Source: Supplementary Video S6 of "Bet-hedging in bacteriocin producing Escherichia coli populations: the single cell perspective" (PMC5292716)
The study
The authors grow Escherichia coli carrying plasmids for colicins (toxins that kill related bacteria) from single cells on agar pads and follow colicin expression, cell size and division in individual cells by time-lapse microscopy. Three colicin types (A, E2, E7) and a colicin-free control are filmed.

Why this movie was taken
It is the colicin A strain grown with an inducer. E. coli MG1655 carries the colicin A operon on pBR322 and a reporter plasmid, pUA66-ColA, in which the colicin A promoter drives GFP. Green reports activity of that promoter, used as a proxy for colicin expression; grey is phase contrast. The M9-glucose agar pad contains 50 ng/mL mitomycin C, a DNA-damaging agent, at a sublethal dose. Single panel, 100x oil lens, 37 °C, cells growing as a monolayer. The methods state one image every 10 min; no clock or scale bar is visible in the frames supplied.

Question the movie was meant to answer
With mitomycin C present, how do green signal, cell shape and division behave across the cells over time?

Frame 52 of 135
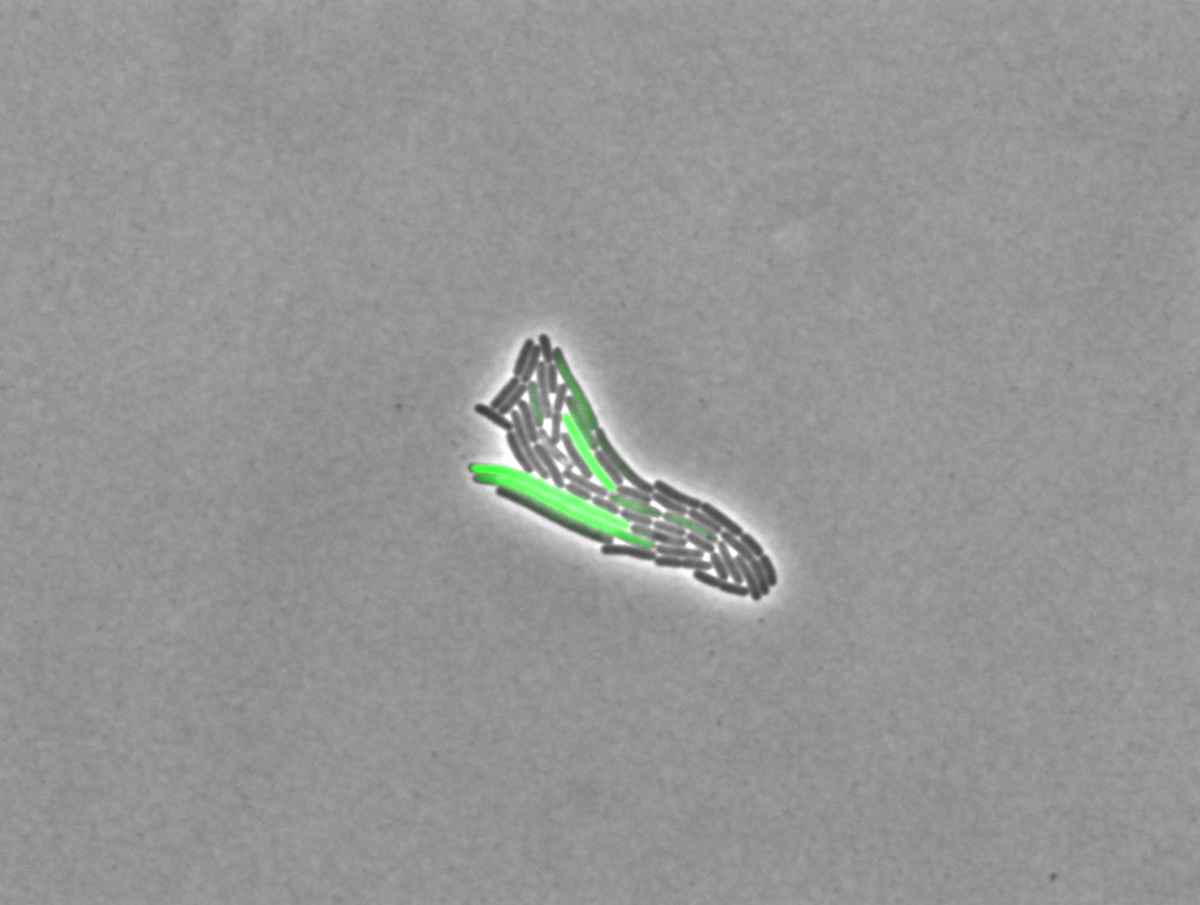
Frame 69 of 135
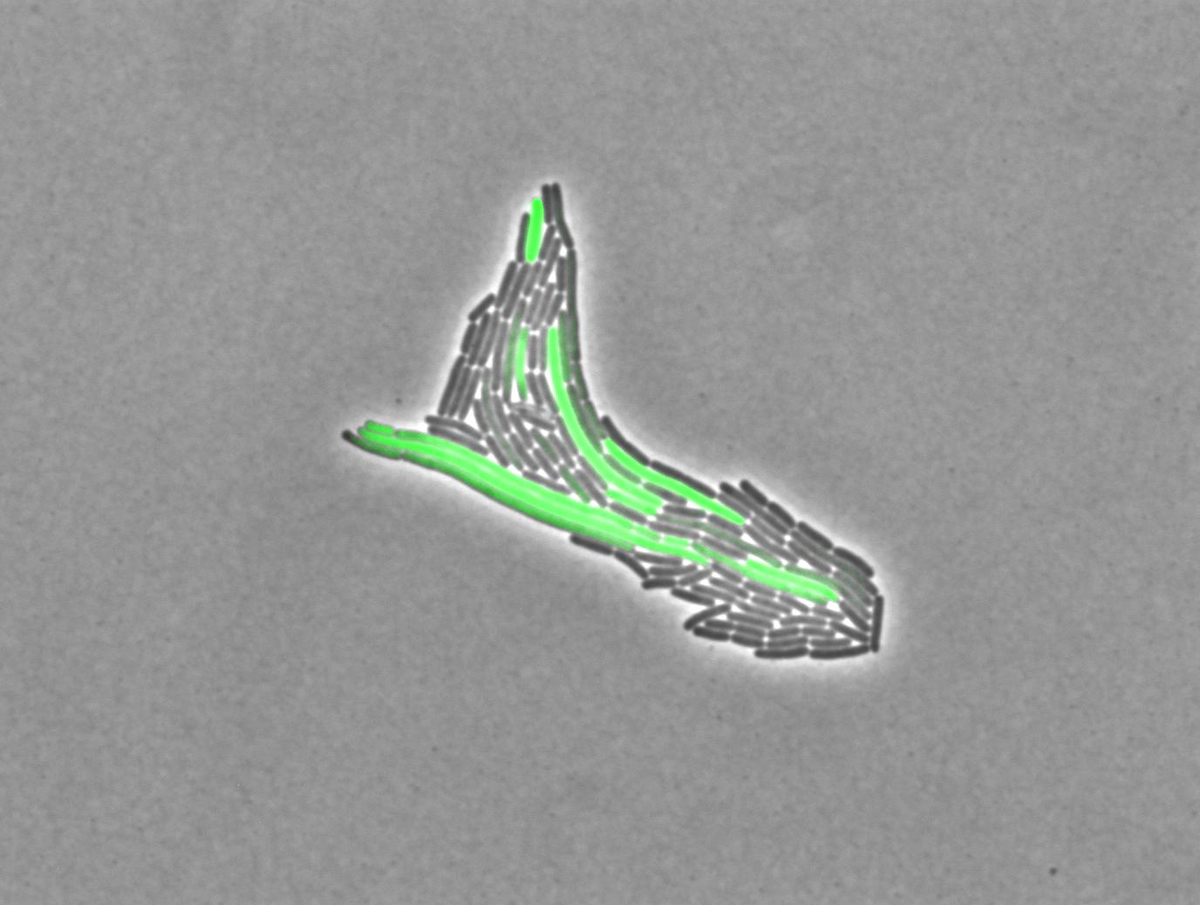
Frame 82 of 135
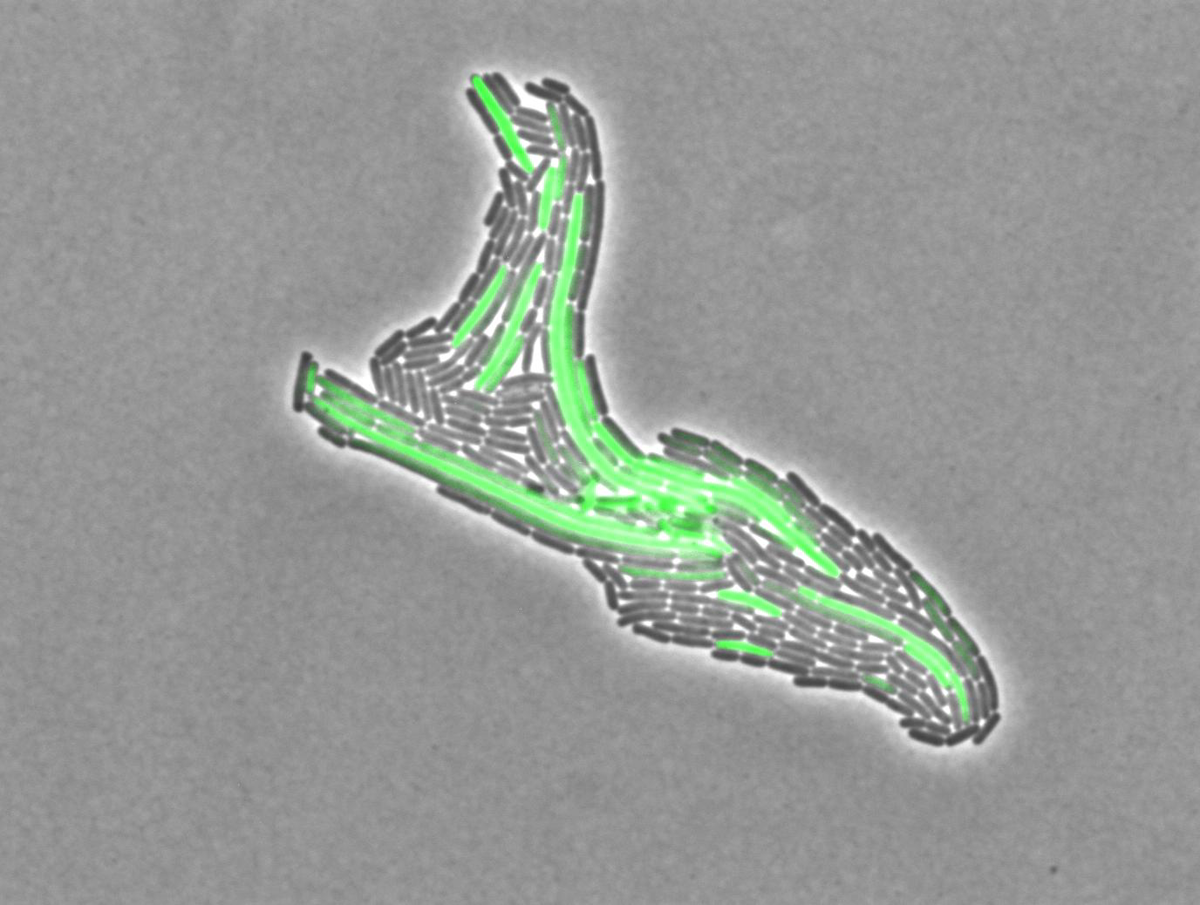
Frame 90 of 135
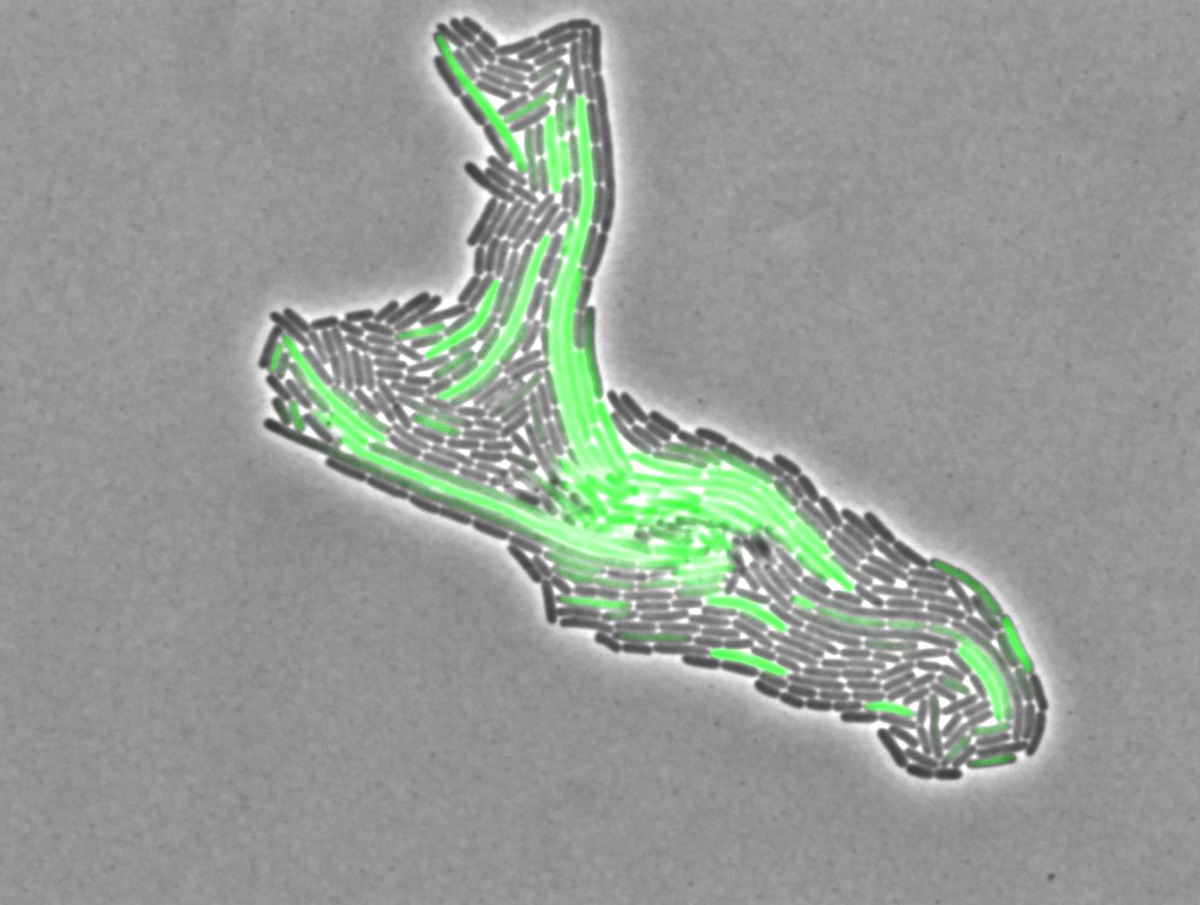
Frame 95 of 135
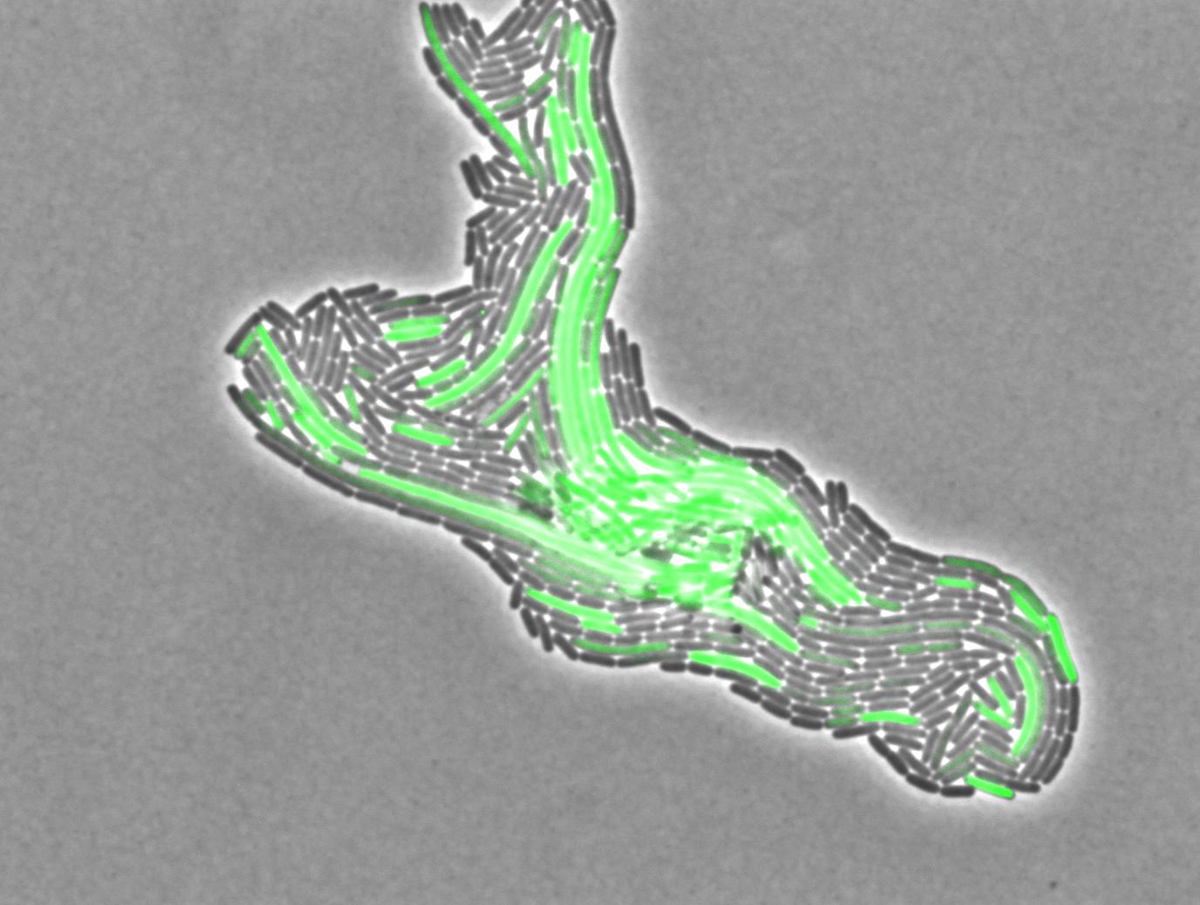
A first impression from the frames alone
Bright filaments shed short polar cells, and some released cells are dim. Seen: the upper filament cuts off a short bright cell by about frame 60. Around frame 77 a short dim curved rod projects beyond the bright bundle, and the lowest filament releases a dim cell at about frames 80-82. Dim rods surround this end by frames 85-95. Established: GFP diffuses freely in undivided cytoplasm, and damaged filaments can recover by cutting off cells near a pole. Inference: a dim daughter of a bright filament is unexpected if both shared cytoplasm until separation. The tip may have been sealed off well before visible separation, or the dim cell may be an unrelated neighbour that slid in. If truly shed, such cells could let a damaged producer lineage seed non-producing descendants.

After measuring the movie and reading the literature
Dim tip cells come from a dim neighbour
In one movie, both dim cells seen released at the tip of a glowing bundle were cut from a third filament beside the two bright ones, and much of that filament's green looks like glow from its neighbours, though some weak signal of its own cannot be excluded.

Limits first. The decisive tests, raw unclipped GFP, a spill model matched for source brightness and a septum marker, were not run, and one imperfect comparison went against my reading. Everything below concerns one tip in one movie.

The question is whether bright, damaged filaments release dim cells. Two kinds of event occur here. In the first (1 of 1), the upper bright filament constricts at frame 58 and releases a short cell that is bright from birth and still green at frame 86. That is what shared cytoplasm predicts.

In the second, dim rods appear. Followed backwards in phase, 2 of 2 dim releases come from a third, lowest filament. It lay along the edge at frame 36, dark while its two neighbours switched on. Its end cell constricts off at about frame 68, swings out as the curved rod and divides; its new end then releases the short rod at frames 80-82. So the rods are shed, but not by a clearly bright filament. This part is seen.

Why the third filament looked green is inferred. Its green fades outward from the saturated bundle and tracks distance to clipped pixels, r -0.84 to -0.89 at frames 60-68, weaker before and after, down to -0.26 at frame 76. Inside the constricted end cell at frame 68, green excess runs from about 105 to 2. Free GFP should be even within one compartment, so much of it is probably light from the neighbours. By frames 76 and 78 the free tip equals the phase level; at frames 66-74 it still had an excess of 13-52.

Display adds to this. Bright cells are clipped, and the overlay is close to a brighter-of-two blend, so green below the grey level is hidden. A drop in displayed green at frame 76 sharpens the darkening.

Against pure spill, the third filament is greener than other dark pixels at 7-9 px from clipped areas in 11 of 12 frames, and its green rises and falls as a weak expression pulse might. The sources are unequal, so this does not decide, but I put mostly-spill at about 75%, own weak expression at about 17%, and a truly dim cell from an expressing body at about 8%.

The only related paper opened, the source, says daughters of expressers may become non-expressers; its lineage plots do not show filament ends, and Figure 1B shows similar glow. Supplementary Figures S1 and S2 on induced cells were read only as legends. The E7 induced movie looks similar by eye but was not traced.

The idea that damaged producers seed non-producing cells this way gets no support from this site.

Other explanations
1. Fil 3 briefly expressed GFP itself, at a lower level than its neighbours, in both body and end cell, then diluted or fell below the grey level (about 17%). For: a check, rise and fall in a check. Against: the within-cell gradient.
2. Fil 3 body was a real expresser and shed a dim end cell after early sealing of the septum (about 8%). For: body looks green at f60-74. Against: the end cell itself shows the gradient, and the new end of the body looks dark by f80-84 (by eye).
3. Unrelated dim cell slid in (under 5%): the rods are continuous with fil 3 in phase, frame by frame.
4. Display or gain change: contributes at f76, but cannot explain the gradient already present at f68.
5. Repeated frames: none at f50-99.

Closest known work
Opened: only PMC5292716 (source). Same: expressers giving rise to non-expressing daughters. Differs: it does not describe dim cells shed from the ends of bright filaments, and this site does not show that either, so nothing is left as new.
Not opened, search abstract only: PMC11368818 (widefield blur and projection artefacts in microbial cells; same kind of artefact, other data); PMC4353708 and PMC2994835 (heterogeneous SOS and colicin expression); PMC6133276 (filamentation and recovery in E. coli).
Release of cells from ends of DNA-damaged filaments is known from memory; searches did not return the specific papers, so that is a lead, not a test.

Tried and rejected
Comparison with other dark pixels at equal distance from clipped areas went against pure spill in 11 of 12 frames at 7-9 px; sources are not matched in width or true brightness, so it lowers confidence without settling the matter. Upper versus lower flank of the bundle: the lower flank is greener at similar distance, also against pure spill, but bright phase hides green on the upper side. The f77 tip patch landed on the pad and was dropped. Growth of shed cells was only eyeballed and is not claimed. Other movies were not traced. No tool calls remained for further tests.

